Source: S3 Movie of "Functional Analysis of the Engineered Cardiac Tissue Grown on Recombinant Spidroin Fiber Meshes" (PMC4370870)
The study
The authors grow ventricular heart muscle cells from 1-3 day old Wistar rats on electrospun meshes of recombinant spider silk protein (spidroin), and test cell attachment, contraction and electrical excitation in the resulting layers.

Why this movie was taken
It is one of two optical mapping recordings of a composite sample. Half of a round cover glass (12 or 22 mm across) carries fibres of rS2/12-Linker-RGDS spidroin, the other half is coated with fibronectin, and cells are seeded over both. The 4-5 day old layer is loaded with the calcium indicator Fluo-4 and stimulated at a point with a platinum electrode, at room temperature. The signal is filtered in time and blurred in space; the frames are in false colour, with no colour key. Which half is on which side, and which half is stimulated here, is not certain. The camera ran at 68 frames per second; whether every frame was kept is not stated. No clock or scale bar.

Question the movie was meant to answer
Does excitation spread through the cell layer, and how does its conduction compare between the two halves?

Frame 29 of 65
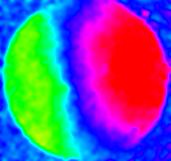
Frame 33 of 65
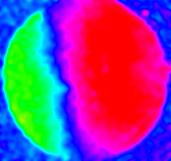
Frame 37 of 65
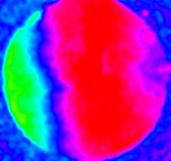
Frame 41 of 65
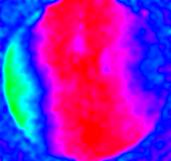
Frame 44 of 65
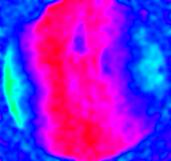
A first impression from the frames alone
One tiny locus is both the activation delay and the core of an early-recovering ring. Seen in frames: the blunt point where the front hangs back (frames 28-37) lies at about the same place as the lower elongated patch that recovers first (frames 46-57). A pinhead core surrounded by more relaxed cells sits there in frames 1-13 and 60-65. The notes treated these as separate features. Late rise plus early fall means a shortened transient at a fixed locus, which simple low amplitude would not produce in all phases. Inference: a poorly coupled cluster, a hole, a fibre knot or a fibroblast island at the border. Such an obstacle could pin a rotating wave at faster pacing.

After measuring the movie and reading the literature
Weak spot in heart-cell sheet dents passing waves
In one sheet of rat heart cells on spider-silk fibres, a dim spot about a millimetre across or less coincides with a dent in the excitation wave, and in both recordings, taken with the wave running in opposite directions, a late streak lies downstream of it, as expected for a small local obstacle, a known kind of defect.

What cannot be tested comes first: there are no raw traces, no image of the spot, no fast pacing and one wave per direction in a single sample. The cause of the spot and its ability to pin waves stay open.

The first reader proposed that one tiny place is at once where the wave hangs back, the heart of a ring and an early-recovering site. The features are real neighbours but not one point with a shortened transient. Decoded with the paper's colour key, the ring core lies at (69,90). The S3 wave, running from fibronectin onto fibres, is most delayed at about (64,88), by 2.5-3.1 frames (37-46 ms if no frame was dropped), the largest delay at 3 of 3 levels. Recovery is earliest near (72,83). The core is mainly a dim spot near the blur limit with nearly ordinary duration; ring cells fall early without rising late; the delay spot rises late and falls late.

Dimness alone does not make such a dent: of the ten dimmest spots, only this one has a delay above 2 frames nearby. Direction is the stronger test. S4 is the same sample with the wave reversed. Registered without using the locus, it has an amplitude dip within 2 px of the predicted core, and the late streak again lies downstream. Across about 940 grid points, only 0.6-1.6% score as high in both movies, and at two of three path lengths the ten best all cluster around this locus. That fits a small obstacle or poorly coupled patch around which waves heal.

Evidence against is kept: in S4 alone the rank is modest (percentile 0.90-0.96), delay at the locus is weak, and the peak lies 20-35 px further on near the border. The ring is only suggestive there (p about 0.06). A chance grouping of unrelated neighbours remains possible.

The paper draws the dents without comment in Fig 7A and 7D, with a recovery notch in 7F; the passages read discuss speed and critical period only. Fig 5B shows gaps between cells on such meshes, at a much finer scale. Pinning to local microheterogeneity in cardiac layers is already stated in a review citing this work, and slowing at micro-obstacles is measured elsewhere. What is left is one unremarked example. Raw traces under pacing from several sides and staining of the spot would decide it.

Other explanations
1. Optical only: dust, hole or dim dye (about 13%). For: the core is a low-amplitude, near-blur-sized spot in both movies, explaining the pinhead in all phases. Against: the largest delay is 5 px off, where amplitude is normal (0.80), and is present at own-amplitude 50% (+1.6 frames); 9 of the 10 dimmest spots lack such a delay, including a dimmer one at (75,45).
2. Two or three unrelated neighbours: dim core, slow strip, early-recovering patch (about 17%). For: positions differ by 5-8 px in S3; S4 delay peaks elsewhere; patches at (78,45) and (107,66) recover early without delay. Against: the joint two-direction score peaks at this locus.
3. Wavelet and blur artefact (about 5%). For: steepest-rise time jumps in stripes. Against: those stripes follow the front, and the place repeats in a separately processed movie.
4. One cluster with a truly shortened transient, the first reader's reading: not supported. The core's width, 25.0 frames, is close to the lower control (25.6); nothing measured rises late and falls early.

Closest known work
Nearest: PMC10604593 (passages opened; review citing this spidroin work): stable spiral waves in cardiac monolayers tend to pin to local microheterogeneity, and fronts deform and slow at an obstacle. Same: small heterogeneity bending waves in cultured layers. Left as new: only the instance, one spot on a spidroin mesh seen from two directions, with early-recovering neighbours in one movie.
PMC6062105 (passages opened): non-conducting micro-obstacles slow and delay activation by source-load mismatch; differs in man-made arrays, engineered cells and sub-millisecond delays.
PMC4829862 (passages opened): islands of action-potential alternans in neonatal rat layers with myofibroblasts and low connexin-43; needs fast pacing.
PMC3817246 (opening seen in search only): simulated source-sink unevenness alters front shape.
PMC4370870 (opened): plots the dents unremarked.

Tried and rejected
Time of steepest rise: dominated by filter stripes, not used. Automatic circle fit of the S4 disc gave too large a radius; replaced by free-scale registration. Single-level S4 recovery maps too noisy; averaged late frames used. Half-fall times are cut off at the left by the movie's end, so duration was compared only near the locus. Upper dim spot (75,45) as a second obstacle: wake score 0.94 in S3 but 0.06 in S4, so it fails. Right dim spot (105,68): moderate in both (percentiles 0.82-0.91), delay only 0.30 frames, undecided. Pinning: not testable.

